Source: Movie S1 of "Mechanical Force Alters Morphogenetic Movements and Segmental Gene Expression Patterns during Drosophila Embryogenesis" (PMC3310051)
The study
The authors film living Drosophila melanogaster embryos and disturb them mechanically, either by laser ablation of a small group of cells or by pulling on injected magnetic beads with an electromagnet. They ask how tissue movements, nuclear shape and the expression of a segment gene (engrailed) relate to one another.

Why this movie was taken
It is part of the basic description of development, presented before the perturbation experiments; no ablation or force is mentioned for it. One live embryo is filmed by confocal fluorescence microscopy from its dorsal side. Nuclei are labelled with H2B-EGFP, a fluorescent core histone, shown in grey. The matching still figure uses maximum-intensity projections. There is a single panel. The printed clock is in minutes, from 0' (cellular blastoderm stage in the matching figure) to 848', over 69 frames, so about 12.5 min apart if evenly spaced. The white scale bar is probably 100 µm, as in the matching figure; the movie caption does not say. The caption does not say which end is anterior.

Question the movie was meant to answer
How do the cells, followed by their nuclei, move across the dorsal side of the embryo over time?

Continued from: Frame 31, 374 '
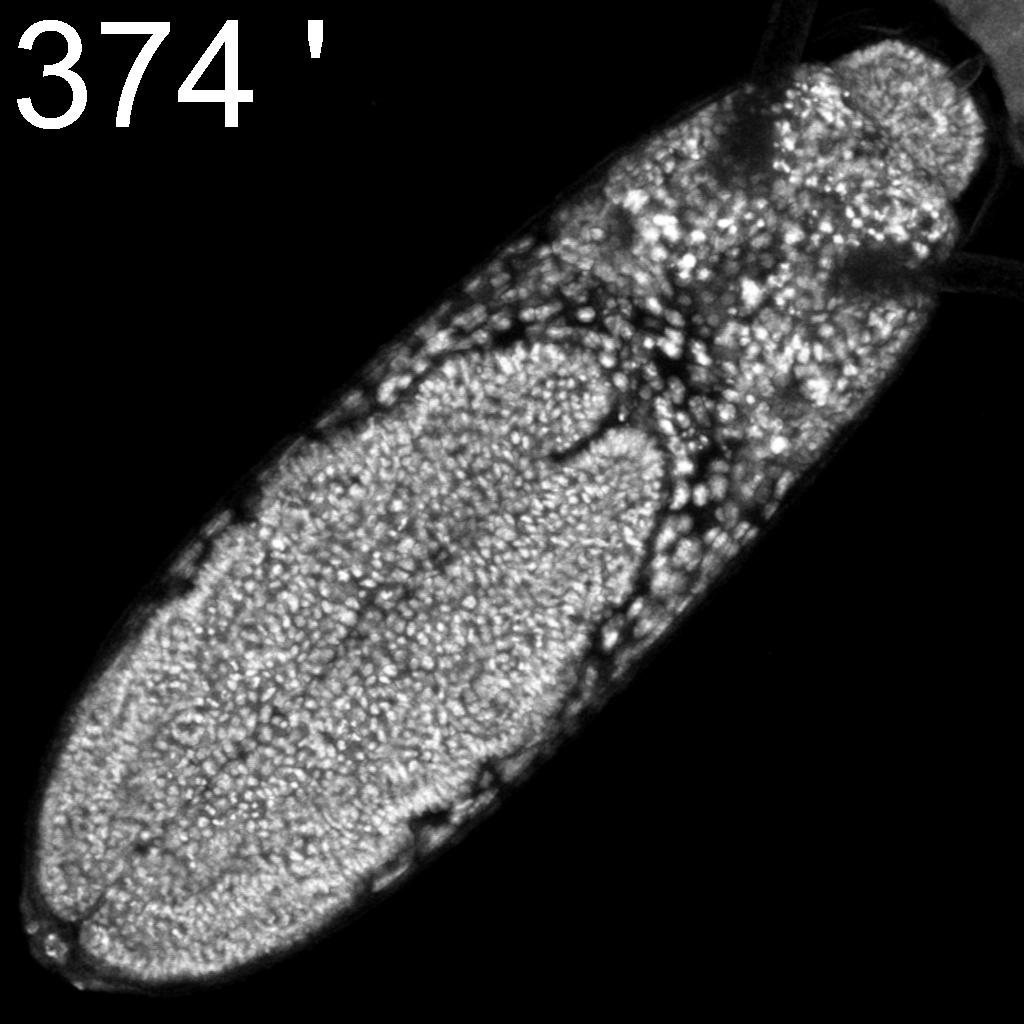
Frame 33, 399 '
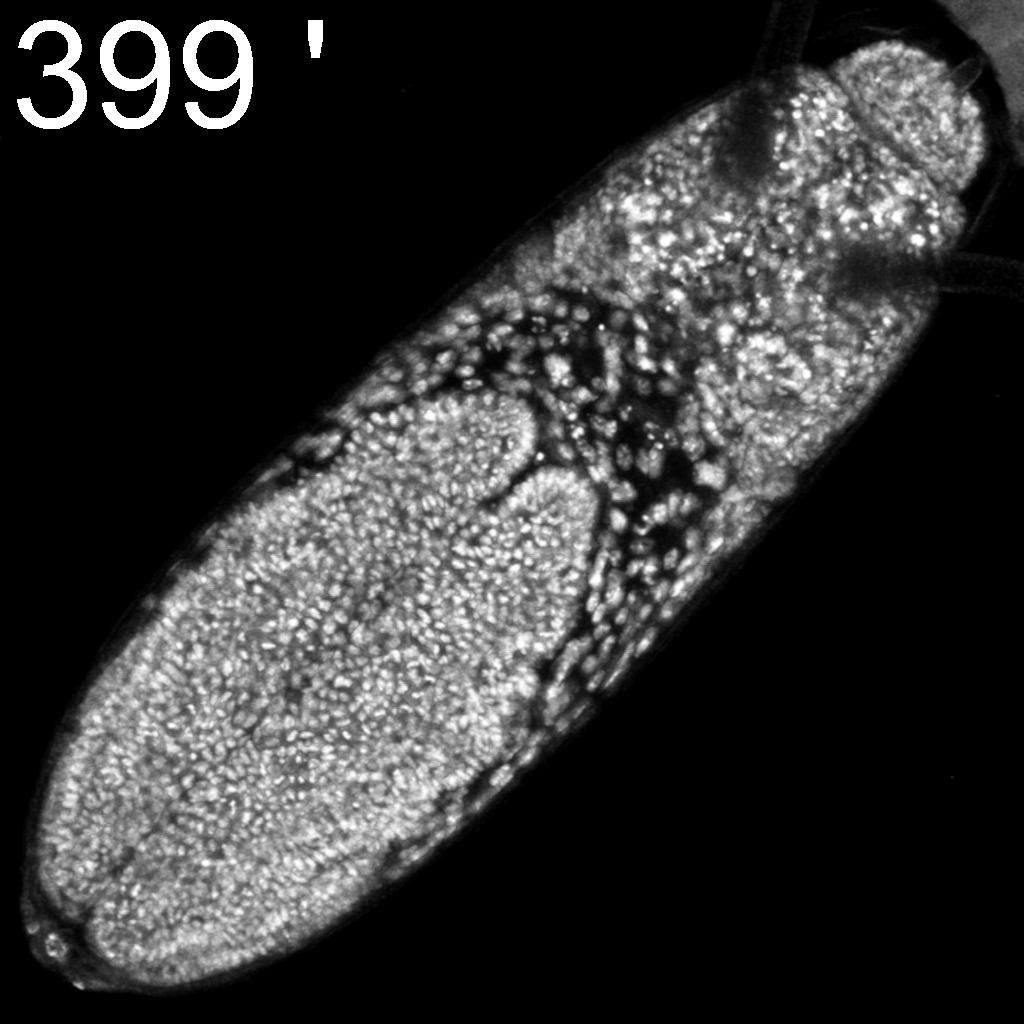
Germ band retraction is speeding up. Both lobes draw back together with the notch between them, by about a twentieth of the embryo's length or slightly more in 25 min, with the larger step after 386'. The tip moves as a coherent tissue rather than simply reshaping at its edge.

The amnioserosa spreads over the exposed back. Its arc broadens fastest in the second step, leaving rounded nuclei with wide gaps in the centre and elongated ones along the flanks. Central cells are probably flattening widely over the yolk while lateral cells remain stretched beside the band. Small bright specks and fragments among them suggest some dying cells or debris in macrophages beneath, since the projection merges depths.

The band's flank indentations smooth out as it slides back, and its midline furrow becomes less distinct. In the head, a sharp groove now separates the clypeolabrum, consistent with continuing folding, while condensed specks persist behind it.

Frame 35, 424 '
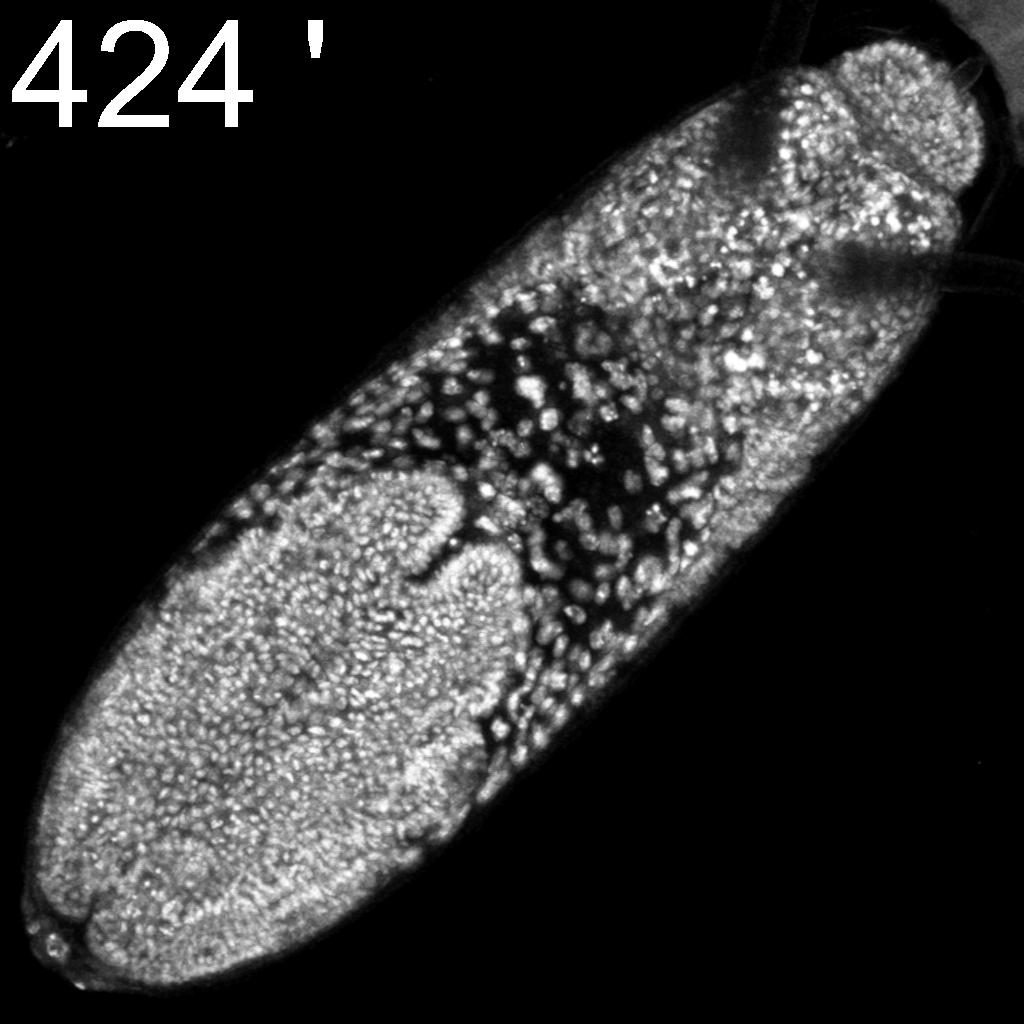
Germ band retraction is still accelerating. Both lobes draw back together by a little under a tenth of the embryo's length in 25 min, with the larger step after 411'. The notch between them keeps its shape, so the tail tip travels as a unit while the tissue behind it must shorten or slide around the posterior pole; nuclei alone do not separate these.

The amnioserosa keeps occupying the exposed back. Along the flanks its thin, elongated nuclei become rounder and more widely spaced, fitting cells that lose their stretched shape as the band leaves. Brighter clumps, curved chains and clustered fragments appear among the central nuclei. Some are probably deeper cells, yolk nuclei or macrophages carrying debris, so not every nucleus here can be assigned to the amnioserosa.

The band's flank edge now bulges between indentations, probably emerging segmental lobes, so the smoothing I noted at 399' was not lasting. In the head, the clypeolabral groove and condensed specks persist.

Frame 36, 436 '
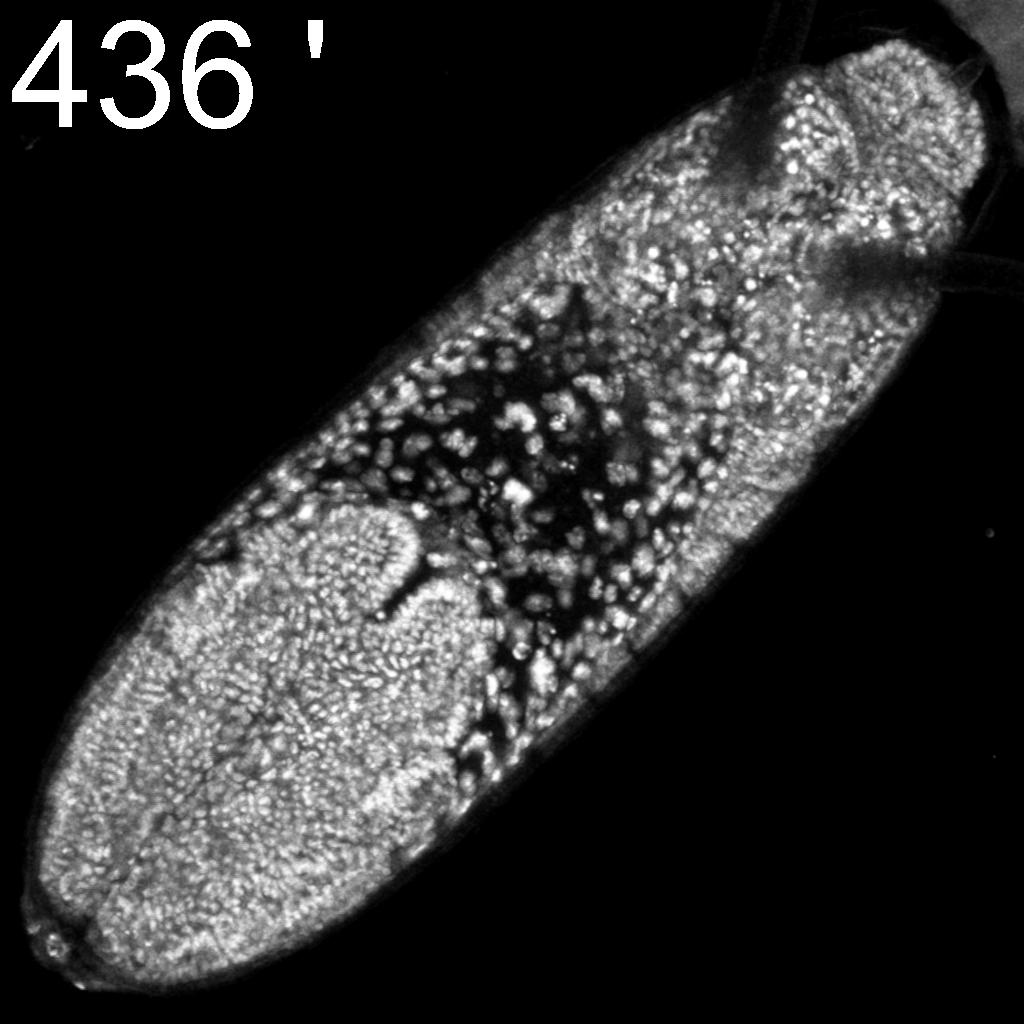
The germ band is retracting at the fastest pace so far: both lobes and their notch draw back together by about a twentieth of the embryo's length in 12 min, matching or slightly exceeding the previous step. The notch stays open and keeps its form, so the tail end is still carried as a unit. The band's ventral midline furrow reappears as a line between the crowded nuclei, so its fading at 399' was temporary.

The amnioserosa continues to take over the vacated back, with rounded nuclei now filling the corner beside the retreating lobes. The curved chains and clumps among them have rearranged beyond recognition within 12 min, while the epithelial lobes keep their shape. This favours moving macrophages or shifting yolk nuclei below the sheet, though the projection prevents certainty.

Along one flank, small evenly spaced notches now mark the epidermis bordering the amnioserosa, probably segmental grooves emerging as the trunk shortens. The head changes little.

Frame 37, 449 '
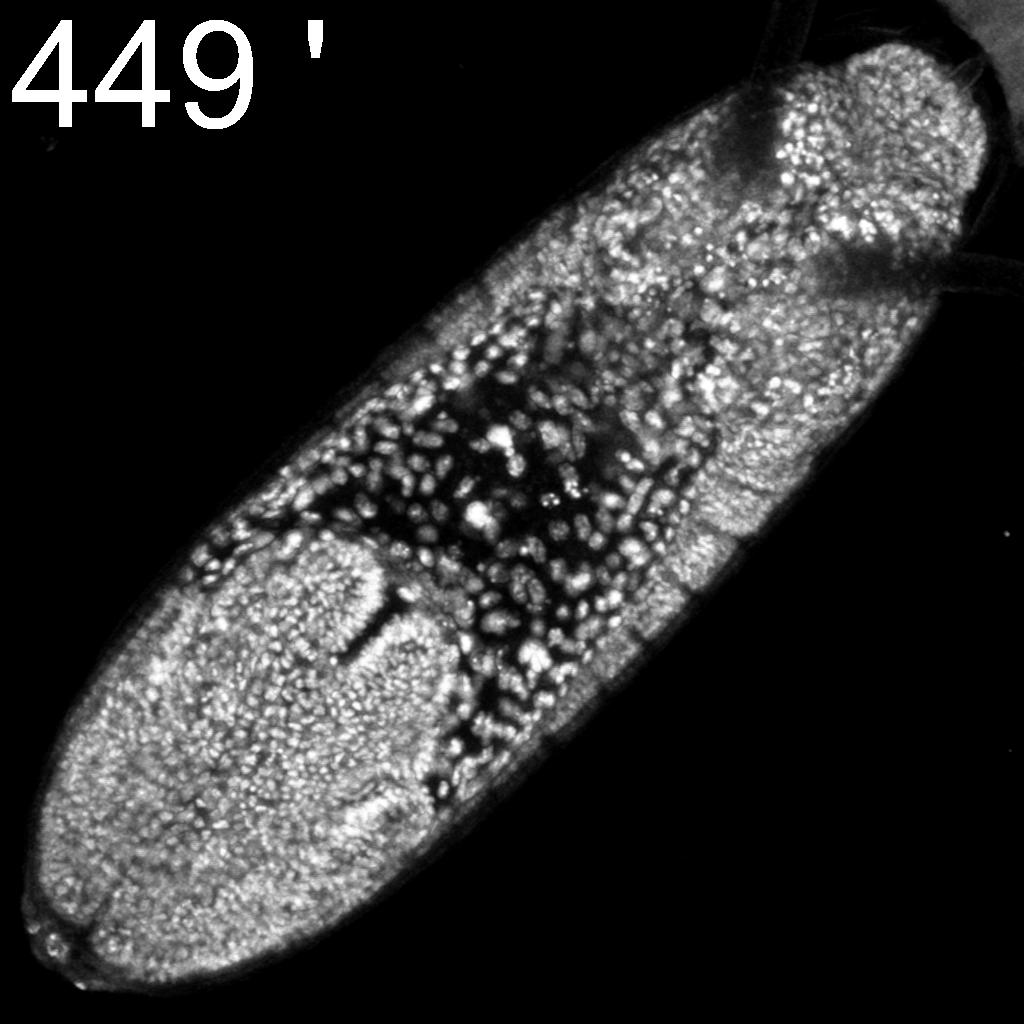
Germ band retraction is continuing at a steady fast pace: both lobes and the notch draw back by a little under a twentieth of the embryo's length in 12 min, about the same as the last step, so the acceleration may be levelling off. A patch of dim, blurred nuclei just ahead of the notch travels with it. It is probably gut attached to the tail end, or amnioserosa overlapping the tip, as described in other work.

The trunk epidermis is dividing visibly into segments. The flank notches have deepened into evenly spaced slits separating blocks of packed nuclei, and more are visible toward the posterior, which strengthens the segmental-groove reading. Similar indentations are beginning on the opposite flank.

Amnioserosa nuclei, mostly separate ovals, now fill more of the back between head and lobes. Irregular clumps are fewer, though two bright ones and a cluster of tiny specks remain, probably yolk nuclei or macrophages carrying debris below the sheet.

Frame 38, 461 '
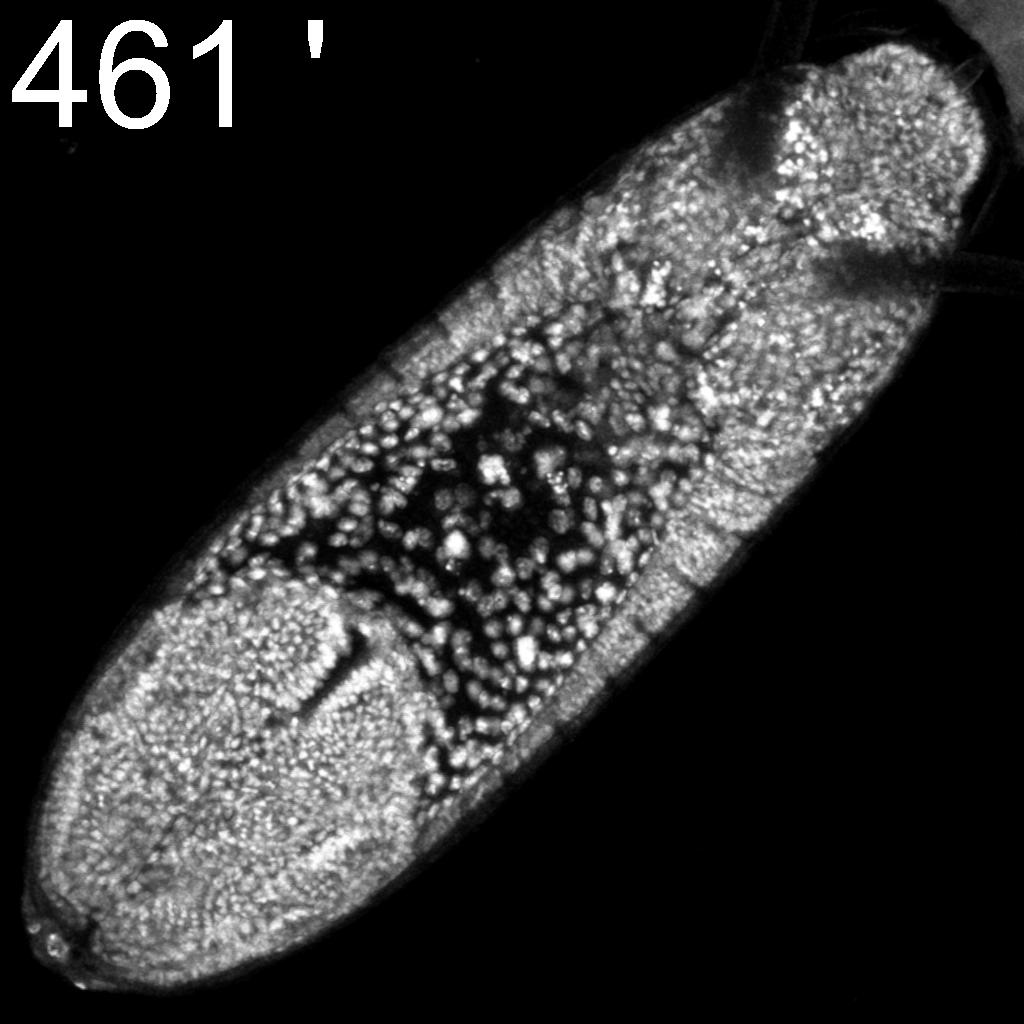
Germ band retraction is holding its fast pace: the lobes and notch draw back together by a little under a twentieth of the embryo's length in 12 min, as in the last step, which supports a levelling-off of the acceleration. The dim tissue ahead of the notch travels with the tail end and now partly bridges its mouth, fitting gut or overlapping amnioserosa attached there.

The amnioserosa is extending behind the tail. Its nuclei along both flanks are rounder, fitting continued relaxation of stretched cells, while others line up in curved rows parallel to the lobes' front, probably because cells there are still drawn along its edge. Two bright central clumps, if they are the same ones, shift posteriorly with the band; yolk nuclei or macrophages beneath could be carried with the overlying tissue.

The epidermis on the opposite flank now also shows evenly spaced grooves, so segmentation is emerging on both sides as the trunk shortens.

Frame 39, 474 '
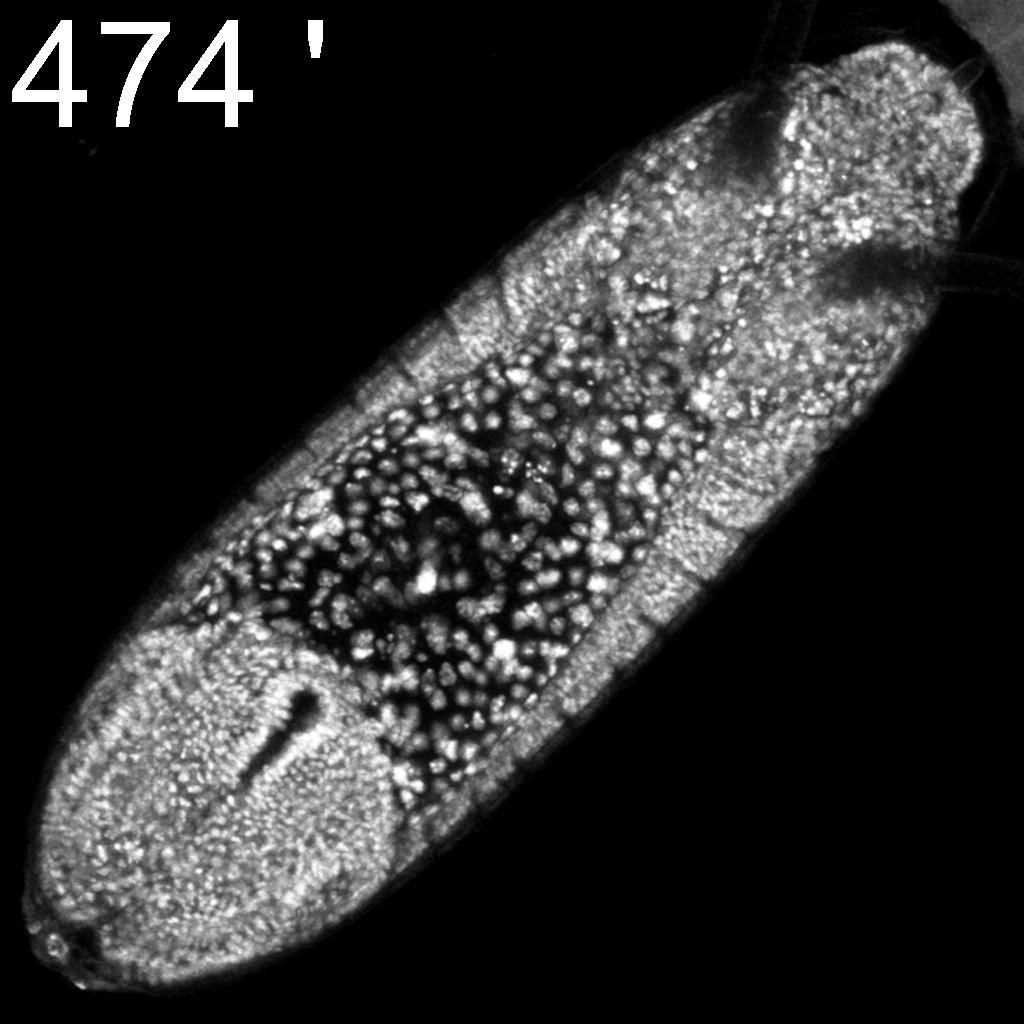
Germ band retraction is continuing at full pace: the tail front draws back by about a twentieth of the embryo's length, or slightly more, in 13 min, so there is no sign of slowing yet. The two lobes now meet as one smooth arch. Small, packed nuclei close the anterior end of the notch, leaving an enclosed midline slit. This favours tail-end epithelium, probably the rim of the proctodeum and hindgut, over overlapping amnioserosa as the bridging tissue I described at 461'.

The amnioserosa fills the newly exposed back almost evenly. The curved rows of nuclei along the tail front have broken into rounded, separate nuclei and the dark gap there has filled, fitting cells that relax as the edge passes, so that alignment was brief. A bright central clump moves posteriorly, but less than the tail, while the speck cluster barely follows. Both are probably in yolk or macrophages beneath, moving partly independently.

Segmental grooves persist on both flanks.

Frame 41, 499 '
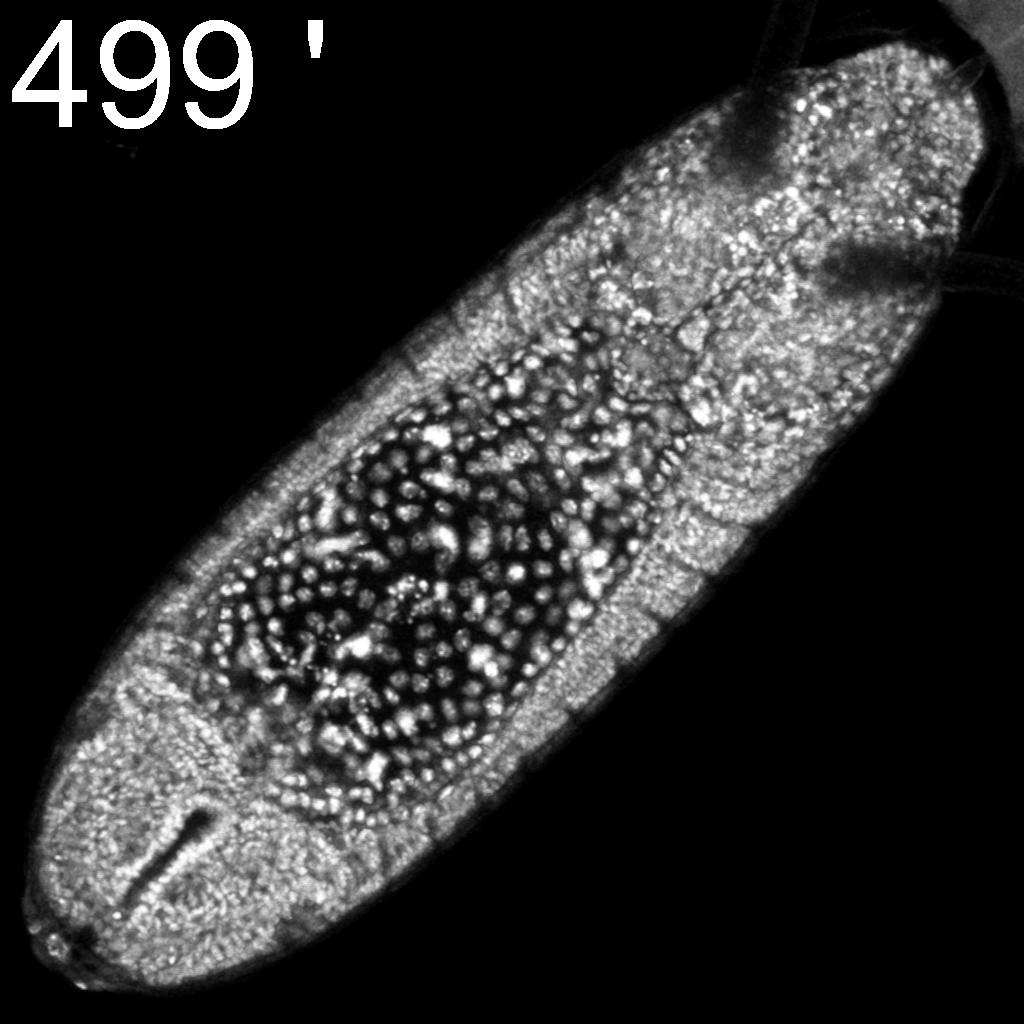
Germ band retraction is past its fastest phase and nearing completion. The midline slit moves back by roughly an eighth of the embryo's length in 25 min: about 7% by 486', the largest step so far, then about 6%. The tail's front edge moves less, about 5% and then 4%, so the band of epidermis between slit and amnioserosa lengthens from a thin rim to a broad strip. The tail may be slowing as it approaches the posterior pole, though one slightly shorter step is thin evidence.

The tail front also changes shape. Its two corners are no longer sharp against the flanks: by 499' packed epidermal nuclei run almost continuously from flank to tail and enclose the amnioserosa in an oval. Small, rounded nuclei line its posterior rim, suggesting the tissue is settling into the outline from which dorsal closure normally starts. Dim, blurred nuclei between rim and slit are probably deeper hindgut or overlapping amnioserosa. A curved groove crossing the tail may mark a segment boundary.

Bright clumps and speck clusters keep rearranging among evenly spaced amnioserosa nuclei, consistent with macrophages or yolk nuclei beneath. In the dorsal head, a midline groove has sharpened, so head folding continues.

